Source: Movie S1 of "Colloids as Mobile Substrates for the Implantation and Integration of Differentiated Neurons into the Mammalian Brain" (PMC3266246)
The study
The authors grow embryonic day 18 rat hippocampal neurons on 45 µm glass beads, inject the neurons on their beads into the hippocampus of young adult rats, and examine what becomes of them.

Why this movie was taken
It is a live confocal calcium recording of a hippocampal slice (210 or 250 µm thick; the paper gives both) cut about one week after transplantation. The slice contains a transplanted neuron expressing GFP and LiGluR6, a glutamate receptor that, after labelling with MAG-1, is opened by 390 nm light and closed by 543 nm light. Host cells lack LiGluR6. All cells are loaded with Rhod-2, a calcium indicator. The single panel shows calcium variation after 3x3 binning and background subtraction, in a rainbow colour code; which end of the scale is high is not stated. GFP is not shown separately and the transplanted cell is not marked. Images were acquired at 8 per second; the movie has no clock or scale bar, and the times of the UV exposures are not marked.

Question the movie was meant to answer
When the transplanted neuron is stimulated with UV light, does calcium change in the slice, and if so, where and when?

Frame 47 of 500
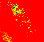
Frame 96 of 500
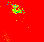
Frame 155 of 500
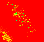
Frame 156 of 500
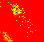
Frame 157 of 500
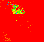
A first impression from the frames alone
The nine large 'calcium' events start and stop along scan lines in all regions, so they probably report the light pulse rather than cell calcium. Seen: nine brief increases raise all three regions. Where one begins or ends within an image, a straight level divides raised from quiet tissue (96, 155, 157, 208, 305, 405, 406, 455), even through the connected main domain. My notes record a return to quiet strength in the next image. Established: cytosolic calcium cleared by separate cells usually takes a hundred milliseconds or more and follows cell borders. Inference: UV-excited fluorescence or detector pickup dominates these events. They may give the missing UV times, but they should not be counted as evoked calcium or synaptic spread. Real calcium could still lie beneath them.

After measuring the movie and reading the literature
Calcium flashes are shaped by microscope scanning
In eight of nine flashes presented as nerve cells answering a stimulated transplanted neuron, the signal switches on or off along one of the microscope's scan lines (14 of 14 mid-image edges), so the flashes most likely record the stimulating light and cannot by themselves show that the transplant has wired into the host brain.

What cannot be tested comes first. There is one movie, already processed, with no shutter log, no raw channels and no control slice. The cause of the flashes is therefore inferred; their timing is measured.

The movie was meant to show that lighting one transplanted neuron raises calcium in host neurons around it. It contains nine brief brightenings and nothing else above threshold. A confocal image is painted line by line, so a signal that switches midway through an image leaves a level boundary. Eight of the nine events have one, 14 in all. In 14 of 14 a row edge fits better than any column edge or shuffled arrangement. Locating each edge with half the pixels and judging it with the other half gave 92% agreement; signal went from -0.06 to 0.89 of full amplitude across the first row and from 1.08 to 0.03 at the end. A row is about 3 ms (inferred). The boundary lies at different rows in different events.

Calcium indicators in spines and thin dendrites take about 90 to 200 ms to decay. Here an injected 10% tail would have shown, and none was seen beyond 40 ms. Most pixels in that test lie in the main domain, so small tails in the dimmer trail and second domain could be hidden by clipping. The best explanation is that the flashes follow the 390 nm exposure and record fluorescence it excites, or other pickup. Hand-read green spots carry the increment more often than Rhod-2-only spots (19/21 v 8/19), which hints at GFP but was neither blinded nor matched for brightness.

Three results do not fit neatly: a 9% excess 15-40 ms after switch-off, brighter lit rows when little of the frame is lit, and the failure of the background-subtraction account to predict dimmer unlit pixels.

The paper reports these events as synaptically evoked calcium. Its Fig 4A matches frames 93-97 by eye, and there the edges happen to lie beside the boxed transplanted cell, so a scan edge can look like spread from it. Three of six circles described as GFP-negative hosts overlie green spots.

The nearest paper opened shows stripes exactly while extra light is on. The mechanism is thus known and the finding an ordinary artefact, of interest because a claim of functional integration rests on it. It does not show that transplanted neurons fail to connect. Raw lines with the shutter log, and UV pulses without MAG, LiGluR or Rhod-2, would settle it.

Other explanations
1. Evoked calcium with synaptic spread (authors). For: timed to stimulation as reported; they cite earlier work that MAG-labelled cells without LiGluR are not activated at 390 nm. Against: row-locked steps in 14/14 edges, no measured latency between regions, no sustained tail. As the dominant signal 3%.
2. Instant calcium loss because 543 nm light closes LiGluR (paper). Closing a channel does not clear calcium already inside (established knowledge), and host cells lack LiGluR. Under 2%.
3. Calcium stepping everywhere at once, with the raster drawing the edge. Would give row edges, but calcium would have to rise and clear within about one row; included in rival 1, about 1%.
4. Imaging-laser power or detector-gain change, electrical pickup, or stray light with no stained source. Fits the timing equally well. The structured increment argues against a uniform offset, but not against a gain or laser-power change, and clipping weakens the test. About 20-25% as the main source; still not calcium, and counted within the 93%.
5. Repeated or spliced frames. No identical consecutive frames, edges at many rows, same edge visible in the published figure. Under 1%.
6. Small real calcium beneath the gate: one bin of seven, 9%, absent in the later bins. About 10% that some is real; untested.

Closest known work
NEAREST, PMC7899518 (opened): modulated stray light makes bright stripes in a laser-scanned image exactly while it is on, and reporter excitation by stimulation light is named as known crosstalk. Same geometry and mechanism; theirs is a controlled test with a 532 nm beam. What is left as new is only the recognition that this movie and Fig 4A carry the signature; no new biology.
PMC3266246 (source, opened): same events, read as calcium.
PMC2034355 (opened): decay constants 91 and 201 ms; benchmark only, different dye, cells and stimulus.
PMC3604637 (opened): LiGluR/MAG neurons drive postsynaptic spikes recorded electrically, so the biology is plausible.
PMC3810613 (opened): genuine LiGluR-evoked calcium with X-rhod-1 in cultured astrocytes.
PMC6466639 (abstract only): actuator/reporter crosstalk. PMC7685170 (opened) gave no usable benchmark. PMC3381315 not available. One search for a correction or comment found none.

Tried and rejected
Column and shuffled edges as controls (columns beat shuffles in 9/14 but rows beat columns in 14/14). Circular alignment of the edge profile, removed by split-half test: the step stayed but softened slightly (0.98 to 0.89). Drift or bleaching: quiet means change by about 3% or less. Activity outside events: no pixel above 6 sd. Build-up before events: none. Tails: injected controls visible, real data show none beyond 40 ms, but only 4 trail and 4 second-domain pixels entered that test. Source of the 15-40 ms excess: unresolved. Frame-wide background subtraction: one prediction met, one failed, so not claimed.

